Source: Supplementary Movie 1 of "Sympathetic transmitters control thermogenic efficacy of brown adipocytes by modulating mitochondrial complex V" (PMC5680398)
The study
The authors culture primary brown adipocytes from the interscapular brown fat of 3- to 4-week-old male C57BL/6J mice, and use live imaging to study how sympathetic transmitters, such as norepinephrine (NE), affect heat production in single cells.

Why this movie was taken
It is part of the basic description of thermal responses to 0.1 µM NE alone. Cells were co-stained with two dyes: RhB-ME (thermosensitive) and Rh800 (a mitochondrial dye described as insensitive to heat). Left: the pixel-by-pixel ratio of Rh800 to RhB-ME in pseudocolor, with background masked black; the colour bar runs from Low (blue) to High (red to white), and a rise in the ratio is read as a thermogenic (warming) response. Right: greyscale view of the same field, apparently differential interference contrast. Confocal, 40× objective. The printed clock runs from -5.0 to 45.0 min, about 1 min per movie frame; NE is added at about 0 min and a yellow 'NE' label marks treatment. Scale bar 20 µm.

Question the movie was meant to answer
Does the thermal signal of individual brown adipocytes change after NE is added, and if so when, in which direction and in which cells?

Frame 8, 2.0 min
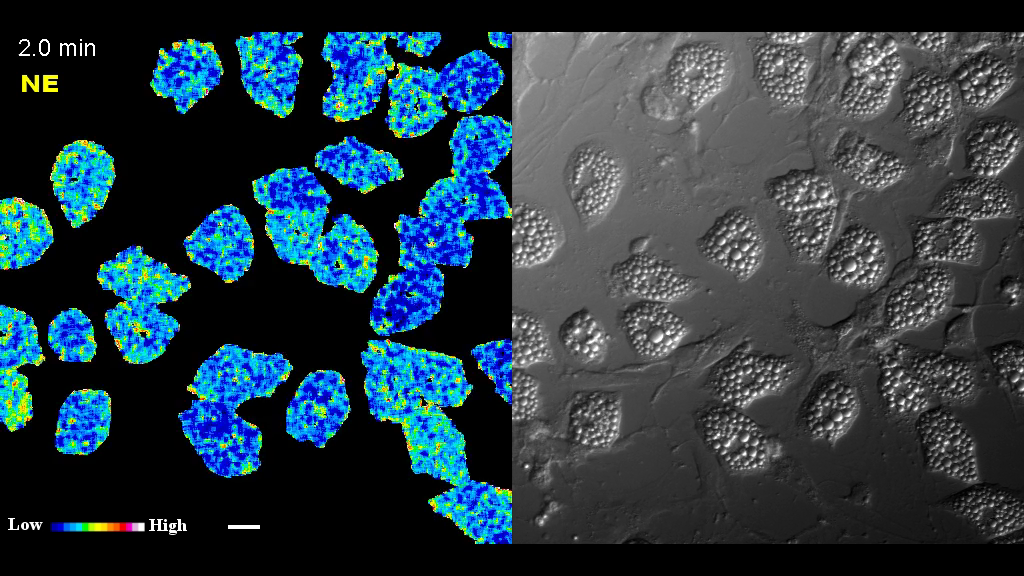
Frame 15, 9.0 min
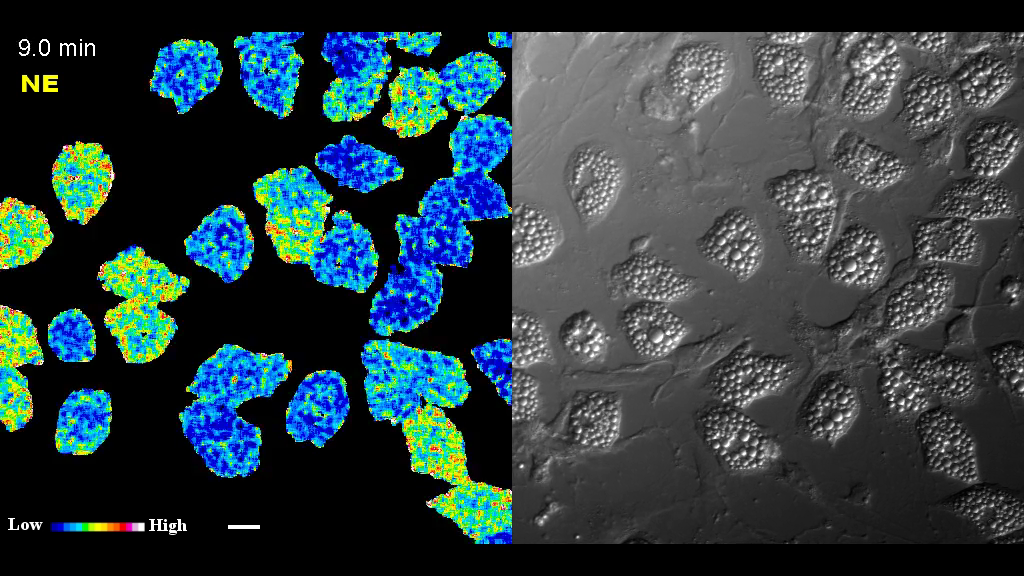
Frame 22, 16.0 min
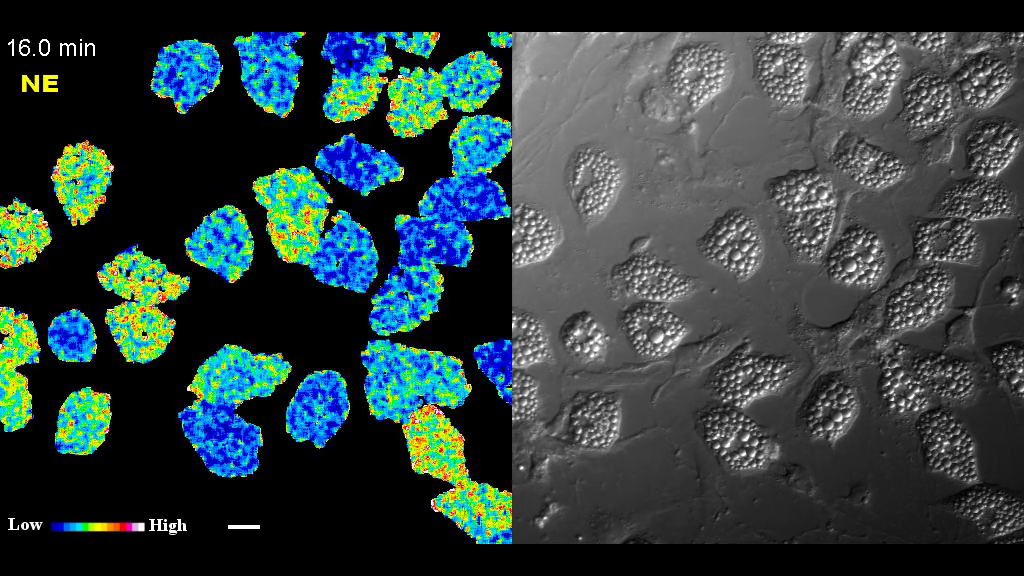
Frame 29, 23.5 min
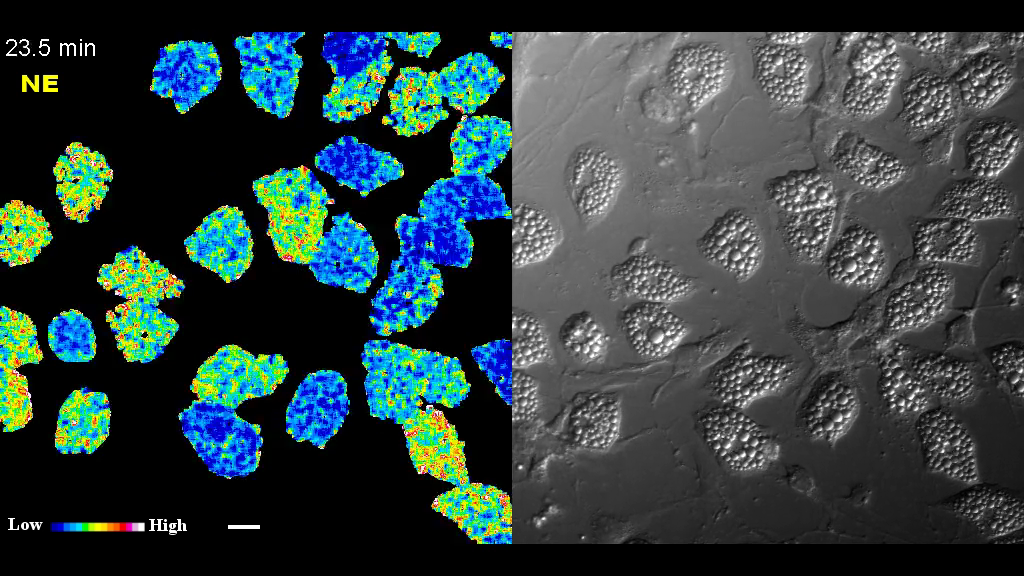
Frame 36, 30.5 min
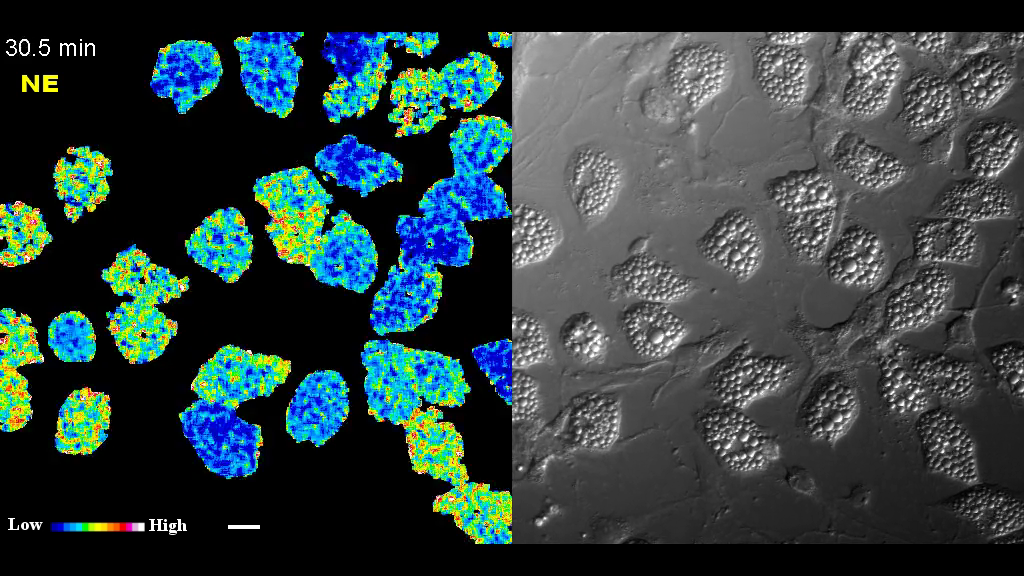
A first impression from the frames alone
Late recruits first move the opposite way for 25-40 min, then flip: the lag may be an active state. Seen: both cells sit below their own pre-NE ratio for most of the recording, then turn upward at about 28.5 min and 42.5 min. From the dye-channel readings in the notes, they had gained about 40% and 80-90% of both dyes before losing them. Inference: NE may first put many cells into a dye-accumulating, probably hyperpolarised state, which they leave once UCP1 leak passes a threshold. Cells called non-responders may then be responders still waiting. The slight brightening of both dyes in nearly all cells at 2 min would fit a shared first phase. A cell that flips after 40 min of constant NE is not explained by ordinary pathway delay.

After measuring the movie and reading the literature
Late fat cells charge first, then switch
After noradrenaline, brown fat cells first take on mitochondrial dye at similar rates, and 20 of 29 then abruptly lose it at times from 3 to 41 minutes, including one cell that the paper marks as having no response.

The limits come first: there is one NE-only field, no vehicle movie, no plasma-membrane probe and no recording beyond 45 min. Cause and mechanism are untested.

Brown adipocytes answer noradrenaline unequally. The source paper sorts them into cells whose mitochondria depolarise and warm, and cells that hyperpolarise and show no response. The first reader saw two late cells move one way and then flip.

The flip is real. In the raw dye channels of this field, the solitary cell gained almost 60 % of both dyes by 27.5 min and then lost them; the flank cell doubled by 40.5 min and began to fall. Pixels were not saturated and focus held. Figure 1 arrows the solitary cell as having no response.

Early responders pass the reader's own test. At 2-3.5 min RhB-ME was up in 29 of 29 regions and Rh800 in 27 of 29. Starting rates did not differ detectably between early switchers and never-switched cells (p=0.63). Twenty of 29 then lost both dyes; nine did not. The loss half-time was 3.5-5 min in 17 of 19 measurable regions, including the solitary cell after its long wait. In an independent NE+ATP field 15 of 29 rise and fall in both dyes, but early RhB-ME gain was seen in only 10.

Several results count against the stronger reading. The ratio dip is a few per cent, depends on background, and is gone in the flank cell by 22-27 min. Part of the gain is diffuse, and the flank cell's last spike looks like unquenching or redistribution. Oligomycin leaves some strongly gaining cells (Fig 2h), so complex V pumping cannot be the whole cause. In favour, cellular ATP falls in the same first minutes as the gain, and oligomycin slows that fall. Nothing here tests a UCP1 threshold, and a long lag does not exclude ordinary variable signalling.

The paper plots a slight common early rise but describes only two populations. The sequence itself is known: PMC5518710 reports a moderate rise in membrane potential with mitochondrial alkalinisation, then an abrupt depolarisation wave, in single brown adipocytes. That paper ties the sequence to activated cells. What remains new is narrow: the early gain also in nine cells that never switched, and lags of 27 and 40 min in two cells.

So this is a new case of a known kind. It suggests that some non-responders are late recruits, shown for 2 of the 11 cells unswitched at 15 min. Next: two-hour recordings with vehicle, a plasma-membrane probe, and fatty acid or forskolin given to waiting cells.

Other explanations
1. Two fixed subpopulations (paper). Against: 20 of 29 cells cross from gain to loss, including an arrowed non-responder. For: 9 of 29 never cross in 45 min. Fixed classes for all cells: 5 %; a lasting non-switching class beside the sequence: about 45 %.
2. Dye unquenching or redistribution. Likely explains the flank cell's last spike (36-39 to 40-42 min: mean +13 %, p5 +35 %, p95 +5 %, CV 0.39->0.35), so the 80-90 % gain before that spike is the safer figure. As main cause of the long gain: 15 %.
3. Plasma-membrane hyperpolarisation or continued dye uptake. Fits the diffuse part; flat pre-NE slope argues against plain drift, but no vehicle movie. 20 %.
4. Dye released by responders taken up by neighbours. The gain begins before the first losses, so it cannot start it; may feed later gain and the brightening stroma.
5. Focus, bleaching, saturation: not the main cause.
6. Ordinary variable delay in receptor or lipolysis signalling: fits the lag spread. The reader's statement that a 40 min lag rules this out is not supported.

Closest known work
NEAREST: PMC5518710 (opened in passages): single brown adipocytes given isoproterenol show phase 1, mitochondrial pH rise with moderate TMRM increase, then phase 2, abrupt wave-like depolarisation (n=9), then heat. It already reports charging before depolarisation. Differs: with a fission inhibitor, pH in non-activating cells fell first, and the triphasic change was said to occur only in activated cells, whereas here 9 of 9 never-switched regions also gain dye. LEFT AS NEW: that shared gain in non-switchers, lags of 27.5 and 40.5 min (2 cells), loss speed not slowing with lag (only one late cell measurable), and a figure-labelled non-responder that switches.
PMC5680398 (source, opened): same cells, two static populations.
PMC5719795 (passages): same dyes, 59.4 % of cells respond to NE; variation left open.
PMC9449420 (passages): two MMP populations with CL316,243; same static reading.
PMC3983686 (passages): depolarisation waves, first at 3.6 min (NE plus palmitate), heterogeneous at suboptimal NE; no pre-gain in passages read.
PMC11535227 (search abstract only): reverse ATP synthase can hold MMP in brown adipocytes.
PMC5635136 (opened by keyword): nothing relevant returned.

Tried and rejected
Results against my reading or null: (a) ratio dip not robust to background, flank back at or above baseline by 22-27 min; (b) Movie 4 early RhB-ME gain only 10 of 29, so the two-dye gain is not general under NE+ATP; (c) C3 and C5 without early Rh800 gain, C6 with late weak gain; (d) 9 of 29 never switch; (e) oligomycin leaves some strongly gaining cells (Fig 2h); (f) diffuse component in the gain and unquenching-like final spike; (g) starting rate does not predict switching (p=0.63, 0.81), and lag does not follow baseline brightness or starting slope; lag vs baseline Rh800/RhB rho -0.37, p=0.046, one of four tests, not trusted; (h) B7 half-time 8.5 and D2 6.0 min, slower than the rest.
Saturation and defocus rejected. Texture correlation dropped because it falls in all cells as organelles move. Late collapse of Movie 4 regions 7 and 9 not interpreted. My first submission called this not found in print; opening PMC5518710 withdrew that.

